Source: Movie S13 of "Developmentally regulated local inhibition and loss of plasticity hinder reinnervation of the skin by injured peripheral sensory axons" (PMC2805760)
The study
The authors cut peripheral axon branches of trigeminal sensory neurons in the head skin of live zebrafish larvae with a femtosecond laser, film what follows, and test how developmental stage and the Nogo receptor/RhoA pathway affect regrowth.

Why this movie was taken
It belongs to the tests of the pathway within neurons. If correctly identified, it shows a trigeminal neuron expressing GFP (white, showing the cell and its axon arbor) together with a dominant-negative human RhoA, cut at 78 hours post-fertilization. Single panel, confocal imaging. The yellow arrow in the first frame most likely marks the cut site. The skin supplied by the cut branches is the denervated territory; it is not outlined here. The paper states that regeneration was followed for at least 12 h; no clock or scale bar is printed, and the frame interval is not given.

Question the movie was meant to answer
What happens to the cut branches and to the remaining axon after the injury, and where does any new growth go relative to the territory the cut branches used to occupy?

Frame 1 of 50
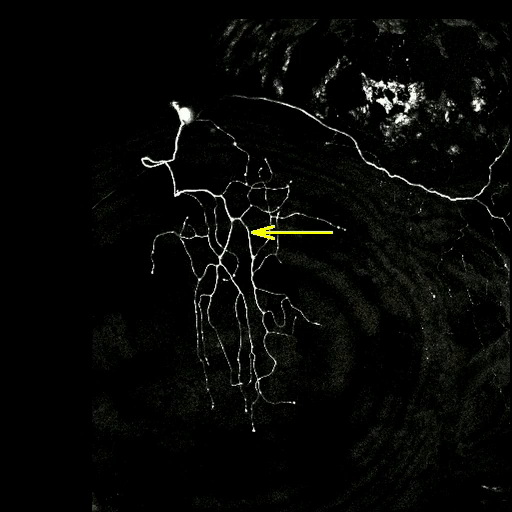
A single trigeminal sensory neuron covers a patch of head skin with its peripheral axon. From the rounded, GFP-bright cell body, a thick trunk loops once and then divides into progressively finer branches, many of them running roughly parallel before ending in free tips. In other work, such endings lie within the thin larval epidermis and detect touch or noxious stimuli, and repulsion between neighbouring arbors helps divide the skin among them. A second labelled axon, probably from another neuron, runs along the far side of the field.

The cut should sever everything beyond the arrow from the cell body, its source of new protein and organelles, leaving an uncut part of the same arbor alongside. Detached branches would be expected to degenerate, while the stump and spared branches could regrow. RhoA normally promotes actomyosin contraction and growth cone collapse downstream of inhibitory receptors such as the Nogo receptor. If dominant-negative RhoA blocks that response, axons may enter skin they would otherwise avoid.

For now the neuron looks uninjured: the branch at the arrow is continuous, and distal branches remain connected and unfragmented, with only the small swellings common on fine sensory axons. This is therefore either before the cut or too early for visible damage.

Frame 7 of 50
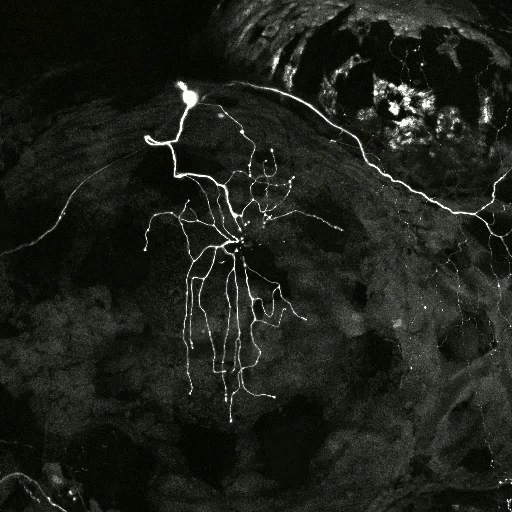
The cut has now been made, so the first frame almost certainly shows the intact arbor. At the arrow site the axon is interrupted, leaving bright fragments around a small dark gap. The side branches that crossed just beside it are broken or missing.

The wound has also drawn in its surroundings: neighbouring branches that ran separately, including the junction of the adjacent thick branch, now converge on the gap. Because several branches bend toward one point together, the skin holding them has probably contracted, as epithelia do when actomyosin closes a wound; retraction of individual axons would not pull them into this pattern. The thick branch next to the cut also seems interrupted here, so the injury may have detached more than the marked branch, though crowding makes the connections uncertain.

Beyond the gap, the long branches remain continuous and GFP-filled. This fits the lag before Wallerian degeneration known from other severed axons. No regrowth is evident from the stump.

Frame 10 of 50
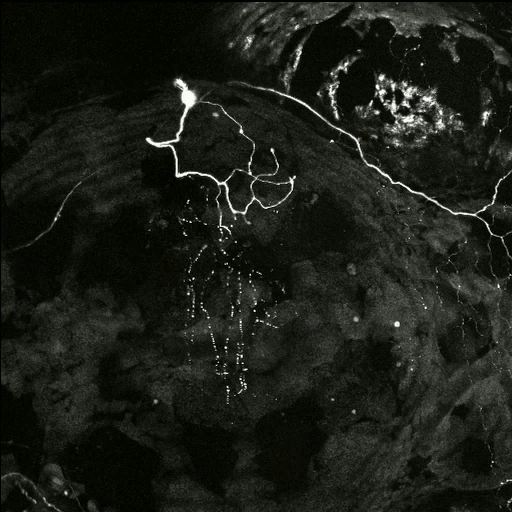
The detached part of the arbor has undergone Wallerian degeneration. After staying continuous at first, its branches broke into beads along nearly their whole length within a single frame step. That favours a self-destruction program running throughout the severed axon over damage creeping out from the wound. In other axons, losing the supply of NMNAT2 activates SARM1, which depletes NAD+ and leads to calcium-driven cytoskeletal breakdown; probably the same happens here, so dominant-negative RhoA does not prevent it. Debris then thins more slowly, going first from the side branches while rows remain along the long parallel ones. In other work on larval zebrafish, keratinocytes engulf such debris (PMC10110399), but they are not labelled here.

Fragmentation also shows which branches kept their link to the cell body. The trunk and the loops nearer the eye stay smooth and bright, with three stumps facing the wound: the marked branch, its thick neighbour, and a thin side branch that leaves the trunk higher up and has lost its end. Another thin branch beads right up to the trunk it seemed to leave, so it was probably fed from the wound side and only touched or passed the trunk. The thick neighbour's stump shortens. The side branch has forked and curled at its tip, perhaps the first regrowth, but none of the stumps has entered the denervated skin.

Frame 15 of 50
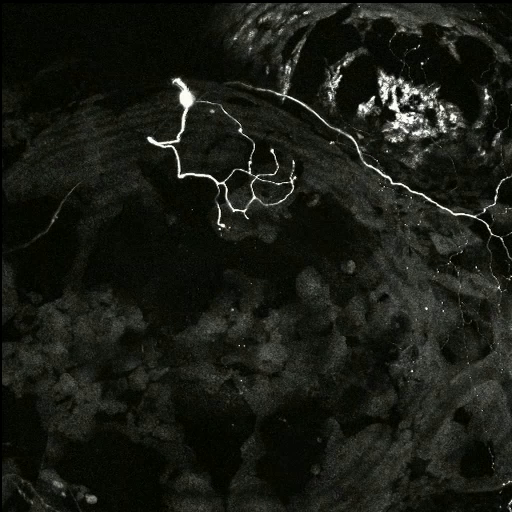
The skin has now cleared almost all of the degenerated axon. The beads thin out steadily, first on the side nearest the wound, while those at the far ends of the long parallel branches last longest, leaving only a few specks. In larval zebrafish, keratinocytes engulf and digest such debris (PMC10110399), so phagocytosis in place is probable, though GFP quenching in acidic phagosomes could make beads vanish before they are fully degraded.

The emptied territory is still not being reinnervated. The cut side branch has lost its forked, curled end and now stops in a blunt, swollen tip, so the earlier hint of regrowth there was a brief exploration or leftover fragments. The marked branch's own stump stays a short stub on the surviving loop, and the thick neighbour's stump has disappeared into that loop. A surviving branch near the eye, however, has put out a short new process, heading toward the eye and away from the denervated skin. The neuron can therefore still extend axon; clearing debris and expressing dominant-negative RhoA have not, so far, been enough to bring growth into the vacated skin.

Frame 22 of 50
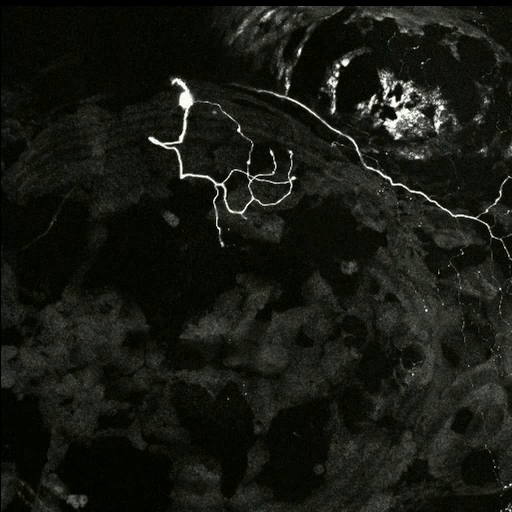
A cut side branch has begun to regrow and is now sending axon into the denervated skin. This is not the stump of the marked branch, which remains a short stub, but the thin branch that leaves the trunk just above it and lost its end at the wound; it is moving into skin mostly supplied by the larger detached branches. After stalling as a blunt, swollen tip for more than half of this interval, it starts to creep forward, then makes its largest advance in the last step. The new stretch is thin, fairly straight and tipped by a small bright end, and it points away from the cell body. It moves much farther than the slight shift of the head, so this is real extension.

The pause is not idle: before the tip advances, the shaft behind it thickens, its GFP signal rising to well above its earlier level while surviving branches hold theirs. The neuron is probably delivering cytoplasm, membrane and microtubules to this stump as it rebuilds a growth cone. Dominant-negative RhoA may let the tip advance despite inhibitory cues, but one neuron without a control cannot show that.

The process near the eye keeps lengthening slightly for much of the interval, then stops, while neighbouring surviving branches hold their shape. The earlier failure to enter denervated skin was therefore a delay, though only a short distance has been reclaimed.

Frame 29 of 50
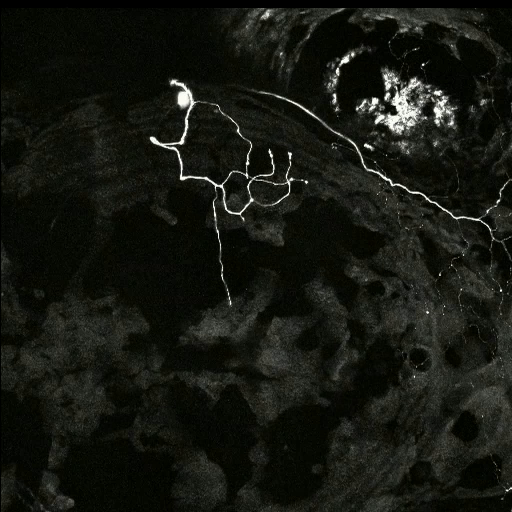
The regenerating stump has shifted from hesitant restart to sustained elongation, carrying axon deep into the denervated skin. Its tip advances throughout the interval without collapsing or retracting, so the branch roughly doubles in length. Midway the tip briefly forks and hooks, then a single leader continues. This is probably a growth cone testing directions before microtubules stabilise one of them. The axon left behind stays continuous, with small swellings but no lasting side branches, so it is reclaiming a path rather than refilling the whole territory. It heads much as the lost branches did, but no guiding track is labelled.

A surviving branch near the eye also sprouts a short, bulb-tipped process toward the neighbouring axon, while adjacent tips barely change. Growth is thus local to certain tips, not arbor-wide. The persistent advance fits weakened RhoA-driven collapse, but without a control it could equally reflect this neuron's own regenerative capacity.

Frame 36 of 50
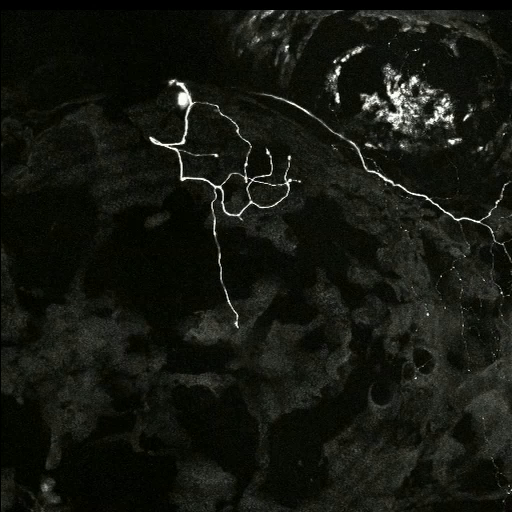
The neuron is now extending axon from a second place: the uncut trunk between the cell body and the wound sprouts a collateral. It emerges on the trunk near the base of its loop, first as a small nub, then as a briefly forked tip, and makes nearly all its length in the last two frame steps. The collateral carries a bulbous tip, probably a growth cone, into the area framed by the neuron's surviving branches rather than into denervated skin. Starting a branch from a shaft requires local actin protrusion and microtubule entry, so growth is not confined to existing tips. Injury signalling or dominant-negative RhoA may favour this, but ordinary larval branching could do so too.

Meanwhile the regenerating axon slows. Its tip gains modest ground and curves, then nearly stalls from mid-interval without retracting, while the shaft behind looks smoother and more even, perhaps as cytoskeleton and membrane consolidate. The sprout near the eye shortens by about a third, keeping only a smaller bulb at its tip, so that exploration was not sustained. Most of the vacated skin remains uninnervated by this neuron.

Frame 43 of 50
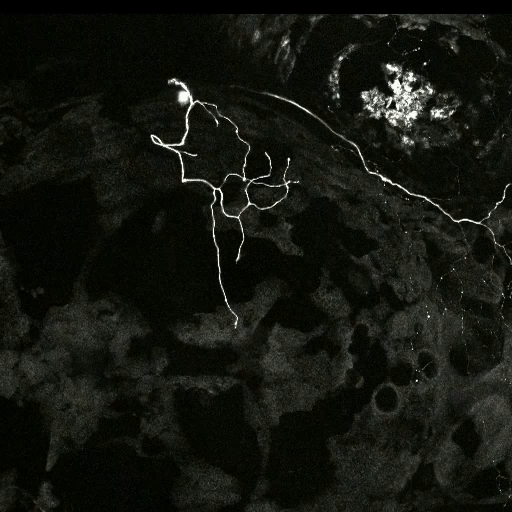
The neuron now sends a second axon into the denervated skin. It comes from the marked branch's own stump, the short stub on the surviving loop beside the wound, which had stayed short until now. It starts lengthening early in the interval, advances fastest midway, then slows. It first curves toward the earlier regenerating axon, then straightens and runs roughly parallel to it without joining, as might be expected if sister branches repel each other. The earlier axon holds its length, so reinnervation now advances through a new tip while the first leader stays stalled but stable.

The trunk collateral proves transient. It extends toward a surviving branch of the same neuron, nearly reaching it, then withdraws to less than its starting length. Contact repulsion is a plausible cause, though touching is not resolved; dominant-negative RhoA evidently does not abolish retraction. Another short sprout appears midway near the cell body and grows beside a surviving branch, again outside denervated skin. Growth thus remains a local balance of extension and withdrawal, with two branches so far reclaiming only narrow paths through the vacated territory.

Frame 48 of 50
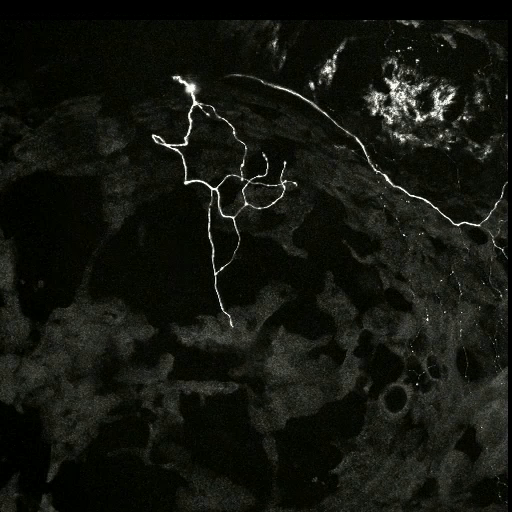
The second regenerating axon now turns toward its sister and appears to meet it, so it no longer opens a separate path through the denervated skin. After pausing for about half the interval, its tip bends toward the first regenerating axon and closes the gap in the last two frame steps, ending at that shaft without visibly crossing it. My earlier suggestion that sister repulsion kept the two parallel is therefore weakened. Dominant-negative RhoA might blunt contact-induced collapse, but this neuron's branches already crossed each other in the loops near the eye before the cut, and there is no control here. In projected confocal images, apparent contact need not mean adhesion or membrane fusion.

The first regenerating axon keeps its length, still stalled but stable. The trunk collateral finishes withdrawing early, and the short sprout near the cell body shrinks too, so retraction machinery still works in this neuron. The two short processes near the eye persist, one of them hooking its tip briefly, but gain little. The only long growth that persists is therefore in the denervated skin, most of which remains empty of the neuron's axon.

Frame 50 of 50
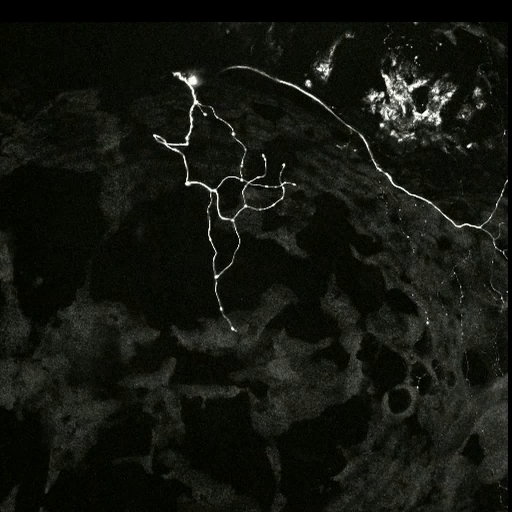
The neuron ends the movie with its regrowth paused but stable. The first regenerating axon keeps its tip where it stalled, and the second still ends on that shaft, where a bright swelling now sits. The contact has therefore not triggered withdrawal so far, though two frame steps are too few to call it stable, and adhesion remains a guess. In the last step the first axon's shaft bends just above the contact, perhaps from altered tension or skin movement.

Small swellings also stand out more along spared and regrown branches. The axons remain continuous, so this is probably cargo, mild varicosity or a change of focus as the head shifts, rather than degeneration.

Overall, the detached branches degenerated and were cleared, and after a delay two cut stumps re-entered denervated skin, while other sprouts stayed short or withdrew. Reinnervation is real but sparse. In other work, cut trigeminal axons at this stage usually avoid their former territory, so this entry is compatible with weakened RhoA-mediated inhibition. However, killing several nearby keratinocytes also promotes regrowth (PMC3101194), and this wound visibly distorted the skin, so only matched control neurons could attribute the growth to dominant-negative RhoA.

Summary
A trigeminal sensory neuron supplies head skin through a branched peripheral axon that depends on its cell body. The arbor is intact in frame 1. By frame 7 it has been cut, and nearby branches converge on the wound from opposite sides, probably pulled by contracting epidermis. The detached branches stay continuous for a while, then bead along nearly their whole length by frame 8, as in Wallerian degeneration. The skin is almost cleared of debris by frame 15, probably by phagocytosis.

The attached arbor survives. A thin side branch that lost its end at the wound stalls and thickens, restarts by frame 22, elongates steadily to frame 29, then slows and stops without retracting. A second axon extends from the marked branch's own stump between frames 36 and 43, and appears to meet the first by frame 48. Sprouts elsewhere stay short or withdraw. At frame 50 the reinnervation is stable but sparse. Without a clock or frame interval, these frames cannot be converted to hours.

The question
The detached branches degenerate and disappear (frames 7 to 15), while the axon still joined to the cell body remains. After a delay, two cut stumps grow into the former territory (frames 20 to 36 and 37 to 48). They reclaim narrow paths, the longer reaching a little less than halfway from the wound to the far end of the lost arbor. Other sprouts, toward the eye or within the spared arbor, add little.

The movie answers clearly what happens to the branches and where new growth goes, although the territory must be inferred from the lost branches. It does not show whether dominant-negative RhoA permits this growth. In other work, cut trigeminal axons at this stage usually avoid their former territory, but injuring several keratinocytes promotes axon regrowth (PMC3101194), and this wound visibly distorted the skin. There is no matched control here, and the dominant-negative protein is not visible.

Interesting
1. The second axon turns toward its sister and ends on it (frames 46 to 50). This could mean weakened self-avoidance, or simple adhesion or overlap; branches near the eye already crossed in the uninjured arbor. Contact is likely, its nature uncertain. Two-colour membrane labelling, high-resolution z-stacks and comparison with control neurons would test it.

2. Long growth persists only in denervated skin, whereas the trunk collateral withdraws near a surviving branch (frames 36 to 45). Vacated skin may lack repulsive neighbours or supply growth cues, perhaps hydrogen peroxide from wounded keratinocytes. Confidence is low to moderate, because cut stumps may simply grow better than shafts, and two short processes near the eye also persist. Ablating a neighbouring neuron without cutting this one would separate vacancy from injury; cutting with and without keratinocyte damage would test the wound.

3. The longest regrowth comes from a thin side branch that lost its end at the wound, while the marked branch's own stump waits until about frame 37. The side branch thickens before it elongates, so the neuron may favour one stump when it delivers material. Confidence is good for which stump grows, low for the cause, since local damage or tissue pulling could also set each delay. Cuts of graded size, with labelled microtubule plus ends and membrane cargo, would test this.

